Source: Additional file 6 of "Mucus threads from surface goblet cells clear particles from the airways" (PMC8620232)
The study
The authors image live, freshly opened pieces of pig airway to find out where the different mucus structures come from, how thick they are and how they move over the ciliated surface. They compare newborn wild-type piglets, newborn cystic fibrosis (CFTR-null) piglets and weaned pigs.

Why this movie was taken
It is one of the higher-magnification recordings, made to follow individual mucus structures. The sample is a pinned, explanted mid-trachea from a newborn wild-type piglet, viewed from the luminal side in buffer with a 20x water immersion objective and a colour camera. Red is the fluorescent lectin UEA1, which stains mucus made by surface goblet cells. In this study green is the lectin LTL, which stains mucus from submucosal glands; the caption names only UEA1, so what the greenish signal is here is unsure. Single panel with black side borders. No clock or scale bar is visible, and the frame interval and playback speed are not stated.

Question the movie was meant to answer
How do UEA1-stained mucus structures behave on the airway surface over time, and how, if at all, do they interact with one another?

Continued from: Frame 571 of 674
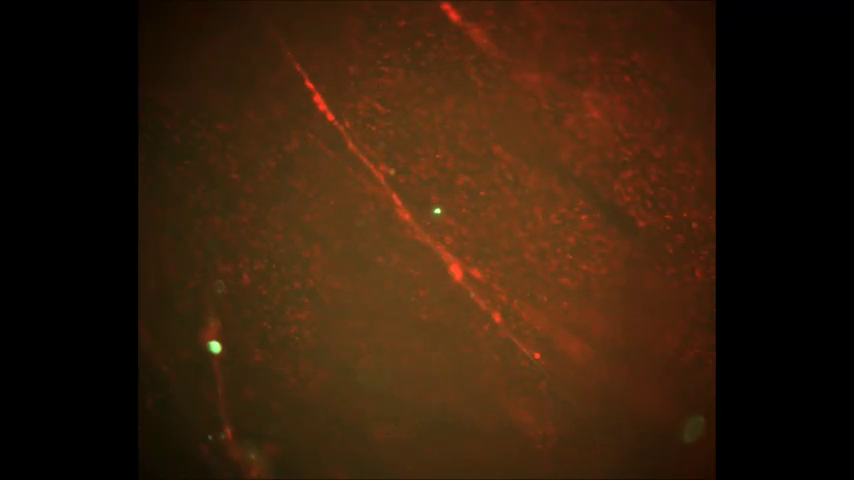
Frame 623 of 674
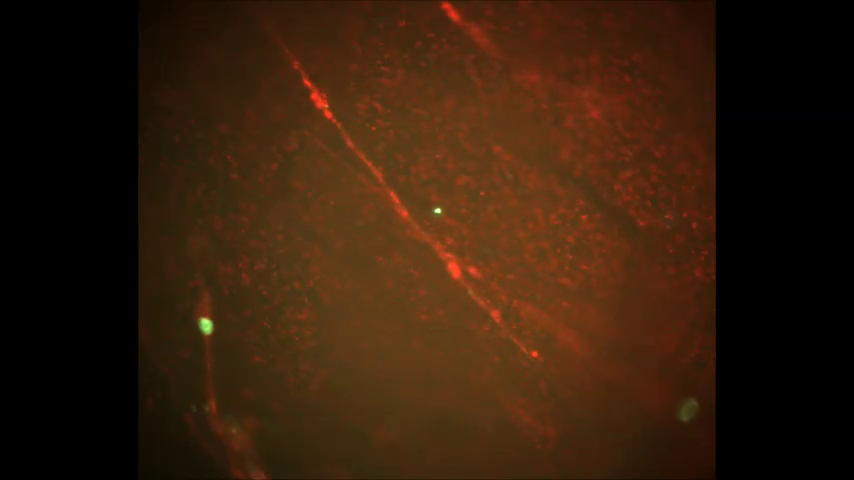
The long strand takes up the UEA1-stained thread that had come to lie along it. The thread and the pale particle at its rear first creep beside the strand at about a quarter of loose pace. Then, within about fifteen frames, the rear is drawn forward as fast as loose material and the thread shortens onto the strand's UEA1-rich clumps, where it can no longer be told apart. The particle stops its rush there and sits on the clump. Such a sudden shortening would fit slack or elastic recoil once a rear hold slipped, although flow beside the strand could also push the particle along. The strand itself does not speed up, and it creeps with its branch past the fixed particle.

The train of goblet-cell mucus travels as one connected body, which strengthens the case for true capture of the bent thread: its stained material stays as a cap on the front of the particle-carrying clump as both advance. The clump moves faster than before, yet the knot behind covers about a third more ground, so the thread between them shortens slightly again. Two small pale particles keep pace with the knot, suggesting that mucus carries them.

A blurred body across the field moves about as slowly as the train without visible attachment, so slow travel alone was weaker evidence for tethering than I suggested.

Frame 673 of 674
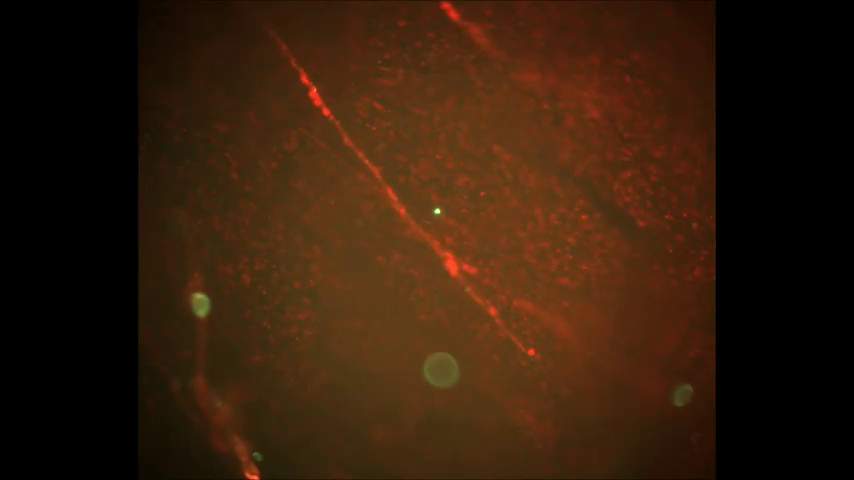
Both captures last to the end of the recording. The bent thread's UEA1-stained cap stays on the front of the particle-carrying clump, and the pale particle brought in by the looped thread stays on the long strand's clump, slowing until it moves little faster than the strand itself. Lasting shared motion favours adhesion or entanglement over chance overlap, though fusion remains unproven.

The knot of the goblet-cell train still outpaces its clump by about a third, shortening the thread between them, while a brighter stained strand follows with a small particle moving at a similar pace. The clump's particle broadens and dims, so the front is probably changing height over the curved surface.

A ring-shaped body crosses at a steady pace, about eight times the clump's, and widens as it defocuses without touching the long strand. The slower blurred body across the field again shows that flow varies locally.

The long strand creeps past the fixed particle with its branch, tail clump and bead, and the branch's stained piece draws close against the main clump. Overall, UEA1-stained structures here touch, catch and stay together, and attachment and local flow probably set their different speeds.

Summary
Surface goblet cells release fucose-rich mucus that UEA1 labels, and ciliary beating probably moves it across the epithelium. Attachment seems to set much of each piece's speed. The frame interval is unknown, so times are frame numbers. One long strand, perhaps goblet mucus on an unidentified core, was held back but never fixed: it crept along its axis for the whole movie, at little more than a hundredth of the loose particles' pace and by under a tenth of its visible length. "Anchored" therefore overstates it. It collected material as it went. A clump beside it slowed almost to its creep (171-255), a neighbouring piece met it and stayed (319-673), a bead was drawn to its tail and then moved with it (331-459), and a looped thread swung onto it and shortened into its clumps (533-623). Elsewhere a second thread crept, stretched, then sped up about fivefold and crumpled (223-255), as if a tether gave way. Small knots moved in jerks (349-359), and two pieces stuck together (393). A slow, particle-carrying clump took up a bent thread (571) and kept it to the end.

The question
The movie answers it largely. UEA1-stained structures do not move as one sheet: some creep, some travel freely, and some switch (223, 353-359). They also interact, and the usual lasting outcome is that a loose or faster piece takes on the pace of a slower one. This is clearest on the long strand, where the bead, two clumps and the strand creep almost together after 417, and at the particle-carrying clump. A companion recording from the same study (Additional file 5) shows a similar curled thread swinging onto an LTL-stained bundle. Not every encounter led to capture: one thread passed beside the long strand freely (255). Earlier work found gland bundles coated with goblet mucus, moving slower than the surface liquid (PMC5596833). Here attachment rests on shared motion; fusion, hidden tethers and pulling forces remain inferred. A single view cannot settle height or frequency.

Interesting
1. Mucus seems to gather where a leading piece slows. Front pieces braked and rear ones caught up (375-393), a bent thread ran into a slow clump (571), and the looped thread slowed at its front before swinging onto the strand (493-571). Uneven drag could thus build clumps without active attraction. I am moderately confident. Tracking many pieces over mapped ciliary beating and flow would test whether joining follows front braking.

2. The small pieces may be beads on an unstained elastic thread. Their gaps opened and closed while they kept in file (375-459), with a faint link at 393; the bead at the strand's tail was also joined by a fine line. I am moderately confident, since shared flow could look similar. MUC5B and MUC5AC antibodies, or cutting between beads with a laser and watching for recoil, would test it.

3. Restraint differs from strand to strand. A separate beaded strand near the particle-carrying clump sped up about fivefold (1-409) while the long strand kept nearly the same creep, and one bright particle stayed almost fixed from 171 on. Loss of surface attachments along one strand could explain this; so could local flow, and my confidence is low. A model of strands that stick to and break from goblet-cell threads predicts such uneven speeds (PMC10661087). Imaging those threads and the cilia beneath each strand would separate the two.

